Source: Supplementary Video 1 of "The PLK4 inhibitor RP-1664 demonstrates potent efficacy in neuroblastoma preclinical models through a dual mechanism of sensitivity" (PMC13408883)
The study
The authors treat human neuroblastoma cell lines and non-transformed control cells with RP-1664, which inhibits PLK4, a kinase that controls centriole duplication, and test how this affects centrosome number, mitosis and cell survival.

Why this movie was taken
It is the control without RP-1664 for live imaging of CHP134 human neuroblastoma cells; a companion movie shows CHP134 cells with the drug, and others show RPE1-hTERT cells. The matching figure panel labels its control DMSO. Live dyes mark microtubules (SPY555-Tubulin, yellow) and DNA (SPY650-DNA, red). Single field, confocal mode on an automated high-content microscope, 40x water objective, 37 °C and 5% CO2. The methods give one image every 4–5 min for about 6 h; the file has only 16 frames, so the interval and the span shown are unsure. No clock or scale bar is visible in the first and last frames.

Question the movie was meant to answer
How do CHP134 cells go through mitosis and separate their DNA when no drug is added?

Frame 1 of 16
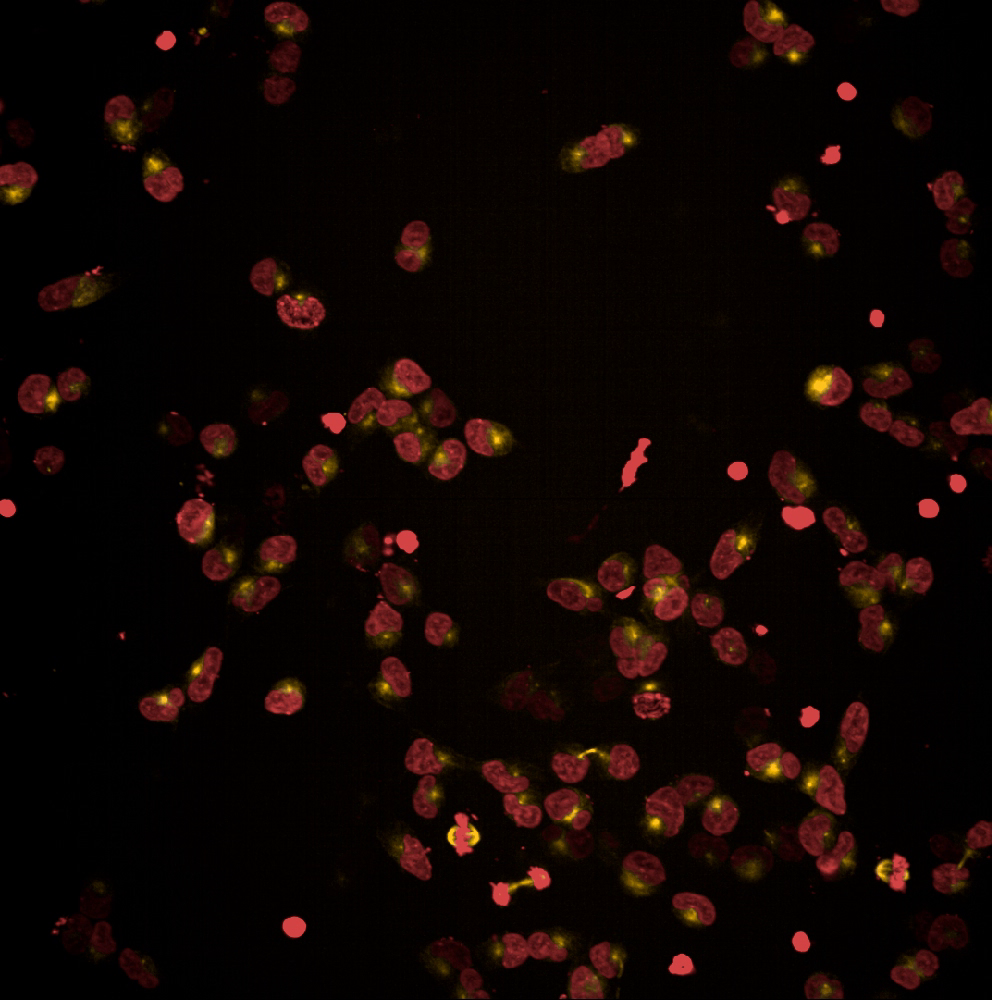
These CHP134 neuroblastoma cells are dividing without synchrony, so this one field holds most stages of mitosis. Normally, PLK4 licenses each centriole to duplicate once per cycle, giving a cell two centrosomes that separate and organise the two poles of a spindle. Spindle microtubules capture the chromosomes, align them and pull the sister chromatids apart. With PLK4 left active here, the movie sets the baseline against which loss of centrioles under RP-1664 can be judged; centrioles themselves are not labelled.

Most cells are in interphase, with smooth nuclei and tubulin dye concentrated in a patch beside the nucleus, probably around the centrosome. Two cells have chromatin condensed into threads and clumps within a still nucleus-shaped outline, with a compact microtubule focus next to it, which fits prophase. Near the lower cluster, one cell has a two-sided spindle flanking a chromosome plate, although some DNA extends beyond the spindle and may not be fully aligned. A second spindle, farther along, holds a more irregular chromosome mass. Close by, two compact DNA masses joined by a microtubule bundle mark late anaphase or telophase, while another pair has already rebuilt rounded nuclei but keeps a microtubule bridge, so abscission is probably unfinished. The scattered compact, uniformly intense DNA bodies lacking tubulin signal are probably dead cells, present even without drug.

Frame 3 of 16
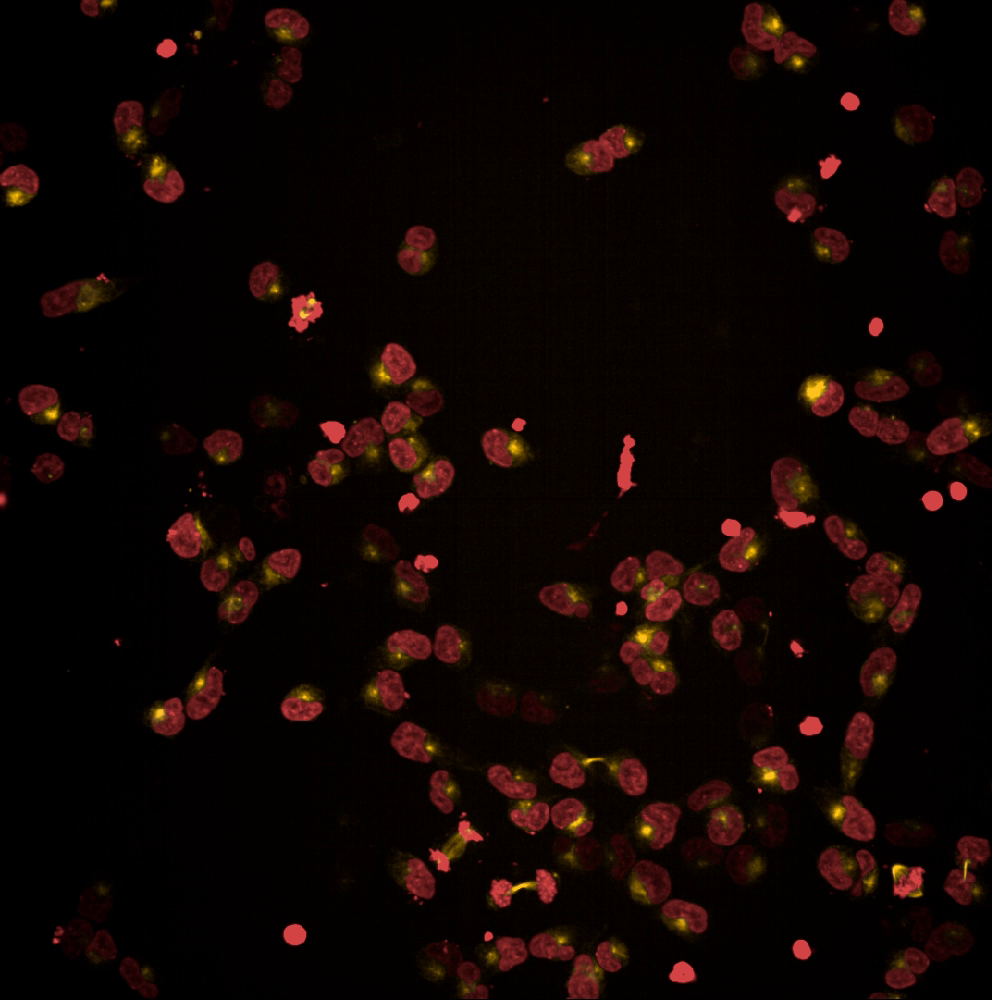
The cell with the chromosome plate has passed the metaphase-to-anaphase switch: its sister chromatids first part into two ragged sets, then move farther toward opposite poles, with a broad central spindle left between them. This suggests the plate was aligned well enough to satisfy the spindle checkpoint, despite my earlier doubt about the DNA extending beyond the spindle; no clear lagging chromosome is visible.

The upper prophase cell has lost its nuclear outline and is now probably in prometaphase. Its chromosomes form a ring around two tubulin patches, probably the two young spindle poles, and a few tiny DNA specks lie outside the ring. The lower one reached a similar stage around a single bright microtubule focus, then vanished from view. It may have left the focal plane; its fate is unknown.

The irregular spindle still holds unseparated chromosomes. It carries a broad tubulin cap on one face and a smaller cap on the opposite face, so it looks two-sided but probably tilted. In the older division, the DNA masses have moved apart and become less compact along a compacted midzone bundle. Both late pairs keep their bridges, showing that abscission lags well behind chromosome separation.

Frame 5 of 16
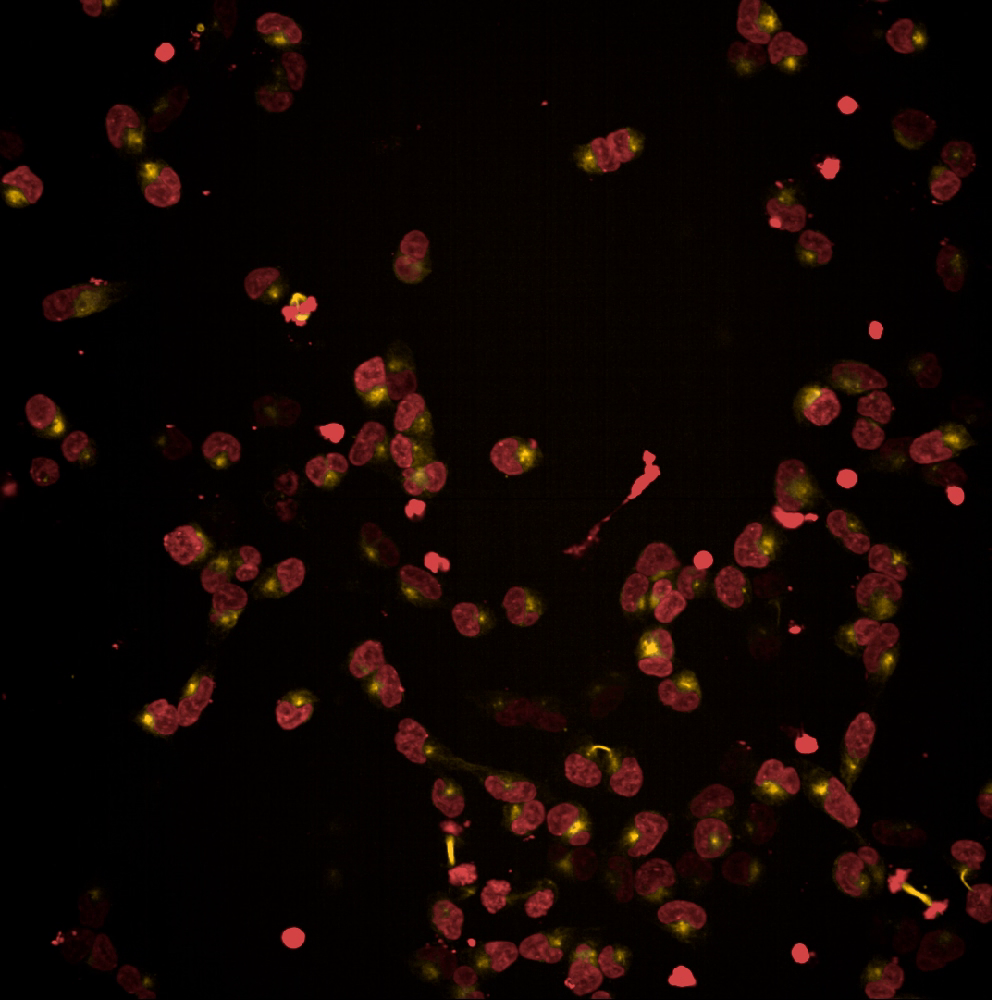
The irregular spindle has now divided its chromosomes into two opposing sets, first with little tubulin signal between them and then with a dense midzone bundle. Its two unequal caps were therefore the poles of a working two-sided spindle. The ragged DNA edges leave small segregation errors possible, but no chromosome mass stays behind at the midzone.

The first anaphase cell squeezes its broad central spindle into a narrow bundle. In other animal cells, this comes from crosslinking of antiparallel microtubules and a contracting cleavage furrow; the furrow is unlabelled here. The older pair beside it loosens its chromatin while its midzone signal fades, through disassembly, abscission or a focus shift. The pair with rounded nuclei still keeps its bridge, which bows as the daughters draw together.

The upper prometaphase cell has built a two-sided spindle. Its chromosomes gather into a band with a bright tubulin cap on each side, so they are probably close to alignment, and they have not yet separated. A few tiny DNA specks stay outside the spindle; they could be detached chromosome fragments, micronuclear DNA or debris.

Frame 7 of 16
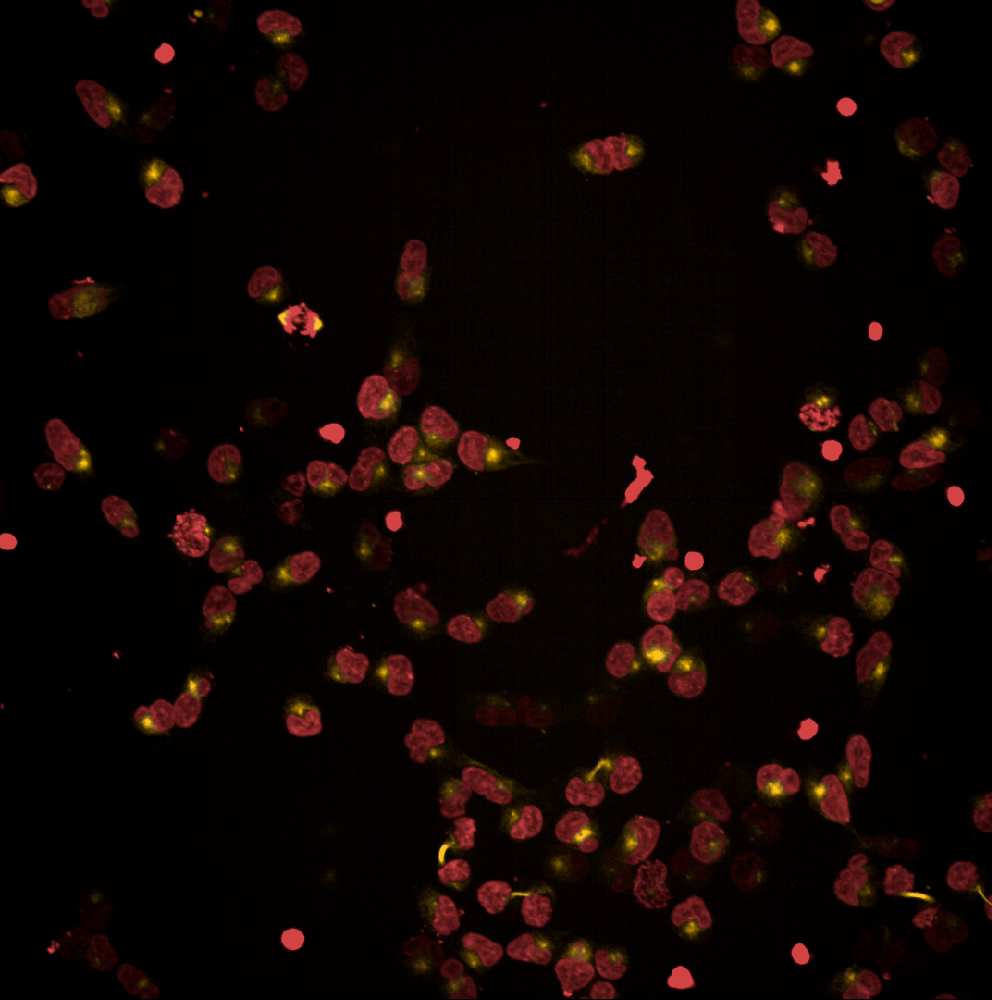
These cells now pass through both ends of mitosis at once, with some condensing chromosomes as others rebuild nuclei. Three more cells have gone from finely textured nuclei to coarse threads or clumps, consistent with prophase. The left and right-hand ones have a clear microtubule focus beside the chromatin. In the right-hand cell, one focus resolves into two close spots, probably two centrosomes starting to part, as expected with PLK4 active. The left cell has bead-like DNA on its nuclear edge.

The upper mitotic cell has finished assembling its spindle. Its chromosomes first form a compact plate with tubulin on both faces; then tubulin caps lie along the plate's former long axis, with a gap within the DNA between them. The spindle has probably turned, and the gap fits early anaphase, though a tilted chromosome ring is possible.

Both recent anaphase pairs loosen their chromatin into rounder nuclei as their midzone bundles bend or arch. The older pair's thin bridge is distinct again, so its earlier fading was not completed abscission and more likely reflected focus. The rounded-nuclei pair also keeps its bridge, now kinked. Intercellular microtubules thus outlast nuclear rebuilding even without drug.

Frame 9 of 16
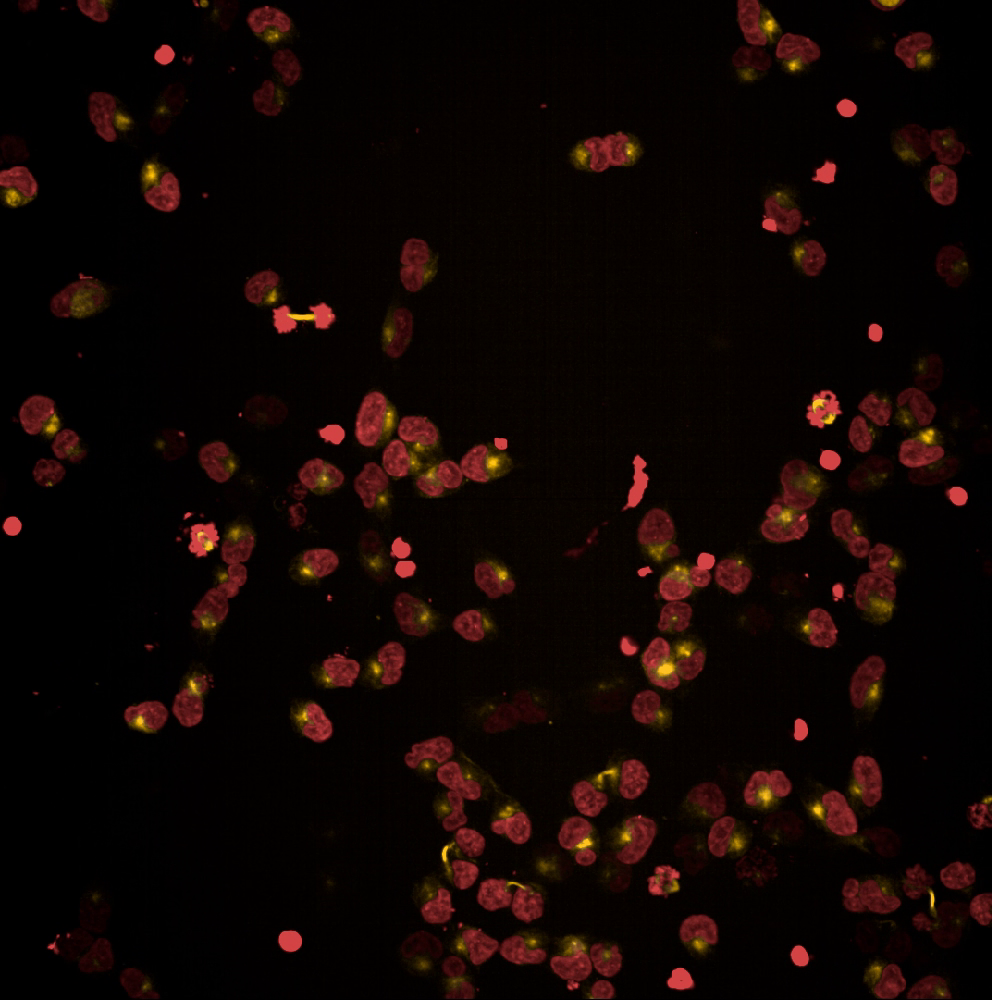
The upper cell completes chromosome separation, settling the earlier doubt: the gap in its DNA was early anaphase, not a tilted ring. Its two chromosome sets move well apart, and its broad central spindle narrows to a dense bundle. No chromosome-sized mass lags, but tiny DNA specks, like those seen outside its earlier spindle, now lie beside the midzone. This is the third two-way separation seen here without drug.

All three prophase cells have now entered prometaphase. Microtubules that lay beside the nucleus now reach in among the chromosomes, so the nuclear envelope has probably broken down. In other human cells, kinetochores in such a rosette first attach to the sides of microtubules (PMC5832872). The right-hand cell goes furthest: its central tubulin splits into two opposing arcs, fitting pole separation. The lower cell shows tubulin on two unequal sides. The left cell has DNA pieces outside its rosette, but beads already sat on its nucleus, so these need not be unaligned chromosomes. None has a clear metaphase plate.

Mitotic entry continues in two more cells: a dim nucleus and one at the right edge, which has two close tubulin foci, condense into threads. Several daughter pairs keep their bridges. One thin bridge at the field edge is lost from view, through abscission or a focus shift.

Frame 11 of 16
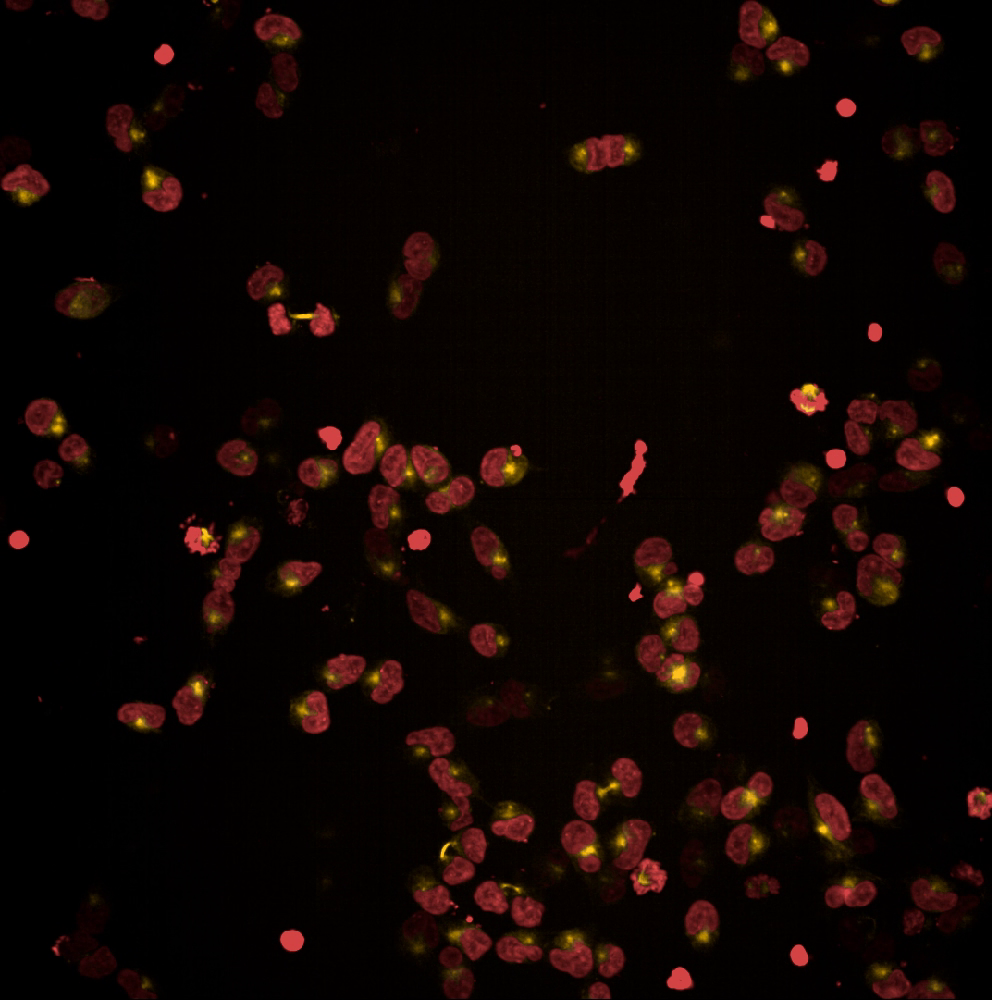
The right-hand prometaphase cell has brought its chromosomes together on a spindle. They become a bar-like plate with tubulin on both faces, as expected when opposing microtubules attach to sister kinetochores and balance the pull. The sisters have not separated; the plate then looks broader and its tubulin caps less even, which could mean that the spindle is tilting or that some chromosomes are still aligning.

The lower cell first shows tubulin on opposite sides of its chromosomes, then a splayed rosette around a streak of tubulin. Its spindle already has two sides, so the rosette is probably a more end-on view after turning rather than a loss of order. The left cell keeps DNA pieces outside its main mass and shows no clear plate; unattached kinetochores may be holding its checkpoint active. The edge cell and the dim cell have moved from threads to rosettes around tubulin, fitting prometaphase.

The upper pair moves into telophase: its ragged DNA sets become smoother, blockier masses as the midzone bundle thins. Older pairs retain shortened or patchy bridges. The lower-right bridge, left by the second division, disappears abruptly, but its daughter nuclei also shrink or dim in this plane, so a focus shift is at least as likely as abscission.

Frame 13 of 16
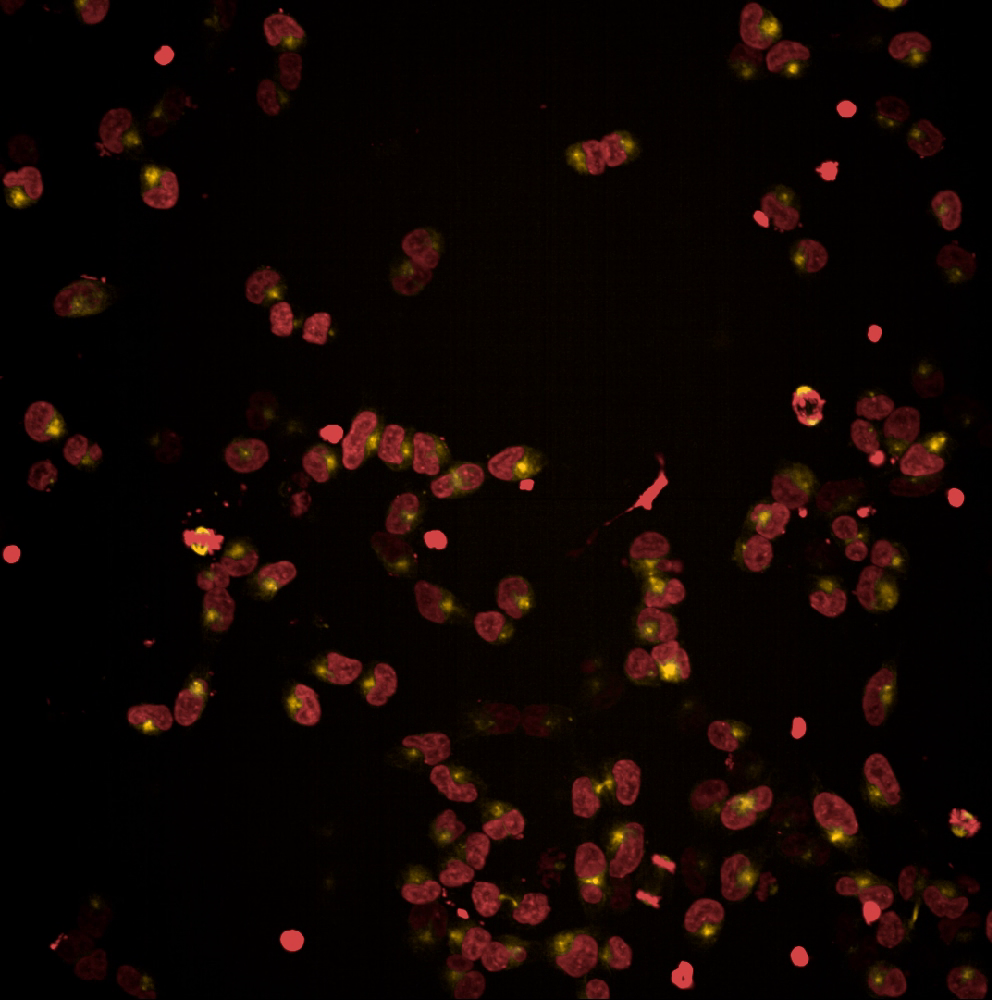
The lower cell is the first of the three to separate its chromosomes clearly. Its splayed rosette tightens into a disc, then gives way to two parallel DNA bars with no obvious chromosome between them. It must have satisfied the spindle checkpoint and activated the anaphase-promoting complex, which frees separase to cut cohesin. The rosette was therefore probably an end-on view of chromosomes close to alignment.

The left cell has gathered its main chromosome mass into a plate with tubulin on both faces, consistent with metaphase. DNA specks remain outside, either unaligned chromosomes or debris. The right-hand cell first shows a clear plate between two tubulin caps, then caps at opposite ends and a gap within its DNA: early anaphase or a tilted ring. The edge cell now has tubulin on two sides of unseparated chromosomes, and another dim nucleus has condensed.

The lower-right bridge comes back into view between the same two daughters, so its disappearance was a focus shift, not abscission. The upper pair's nuclei round up as its midzone bundle bends, then fades to remnants, and an older arched bridge is also lost. Those losses could likewise be focus, or disassembly or abscission, while other bridges persist.

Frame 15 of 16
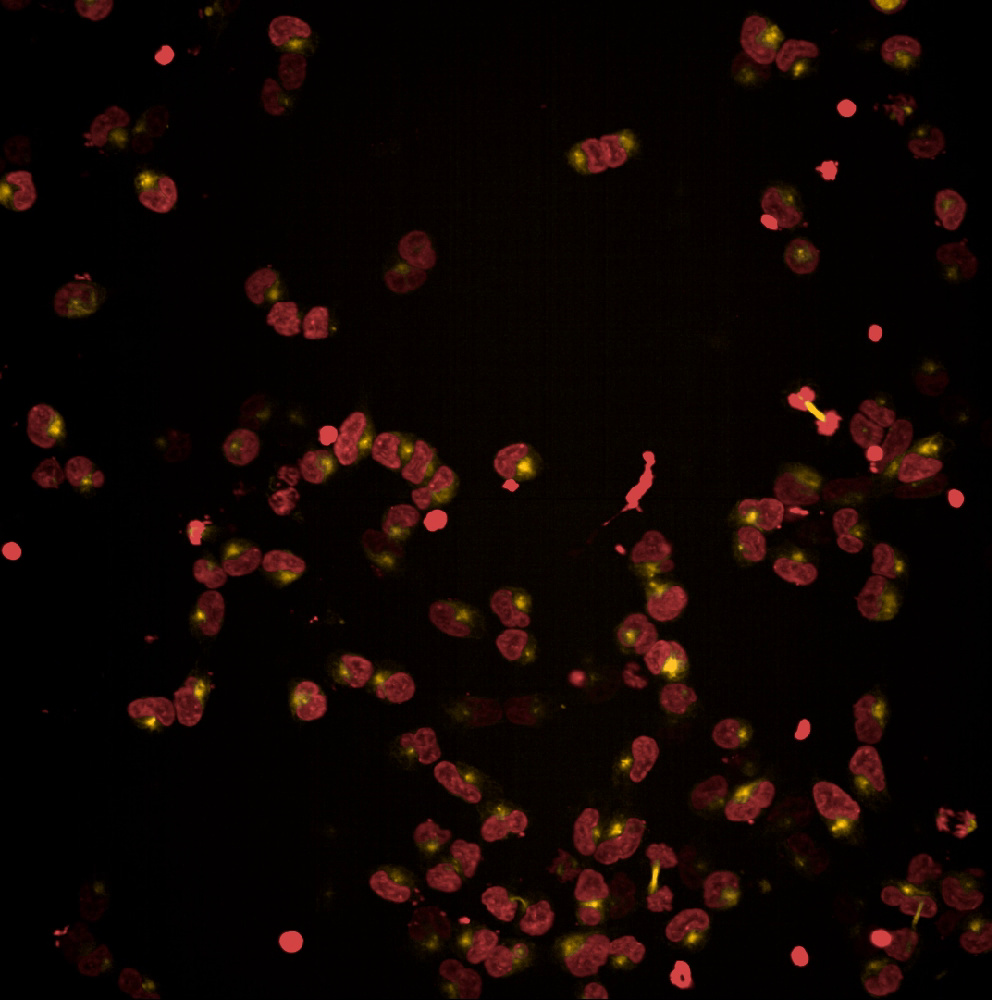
The right-hand cell completes chromosome separation, so the gap in its DNA was early anaphase. Its two sets move apart around a broad central spindle, which then compacts into a dense rod. The lower cell, which showed little tubulin between its sets when they first parted, now builds a midzone bundle that narrows as its chromatin becomes rounder, fitting telophase. Neither leaves an obvious chromosome behind.

The left cell probably also divides, but out of plane. A gap opens in its DNA between a strong and a weak tubulin cap, then one compact bar remains with diffuse tubulin along one face. The bar covers about 40% of the earlier plate's area and matches single anaphase sets in other cells, so its sister is probably out of focus; death is not excluded. The edge cell's ring opens into two facing ragged sets with tubulin on an outer side, favouring early anaphase.

At the upper right, a nucleus has two tubulin foci that roughly double their spacing as its chromatin becomes threads. It then enters prometaphase as clumps with tubulin on two sides.

The rounded-nuclei pair, bridged since the first frame, loses its connection as the nuclei move apart, both still in focus and each beside its own tubulin patch. This favours abscission, while other bridges persist.

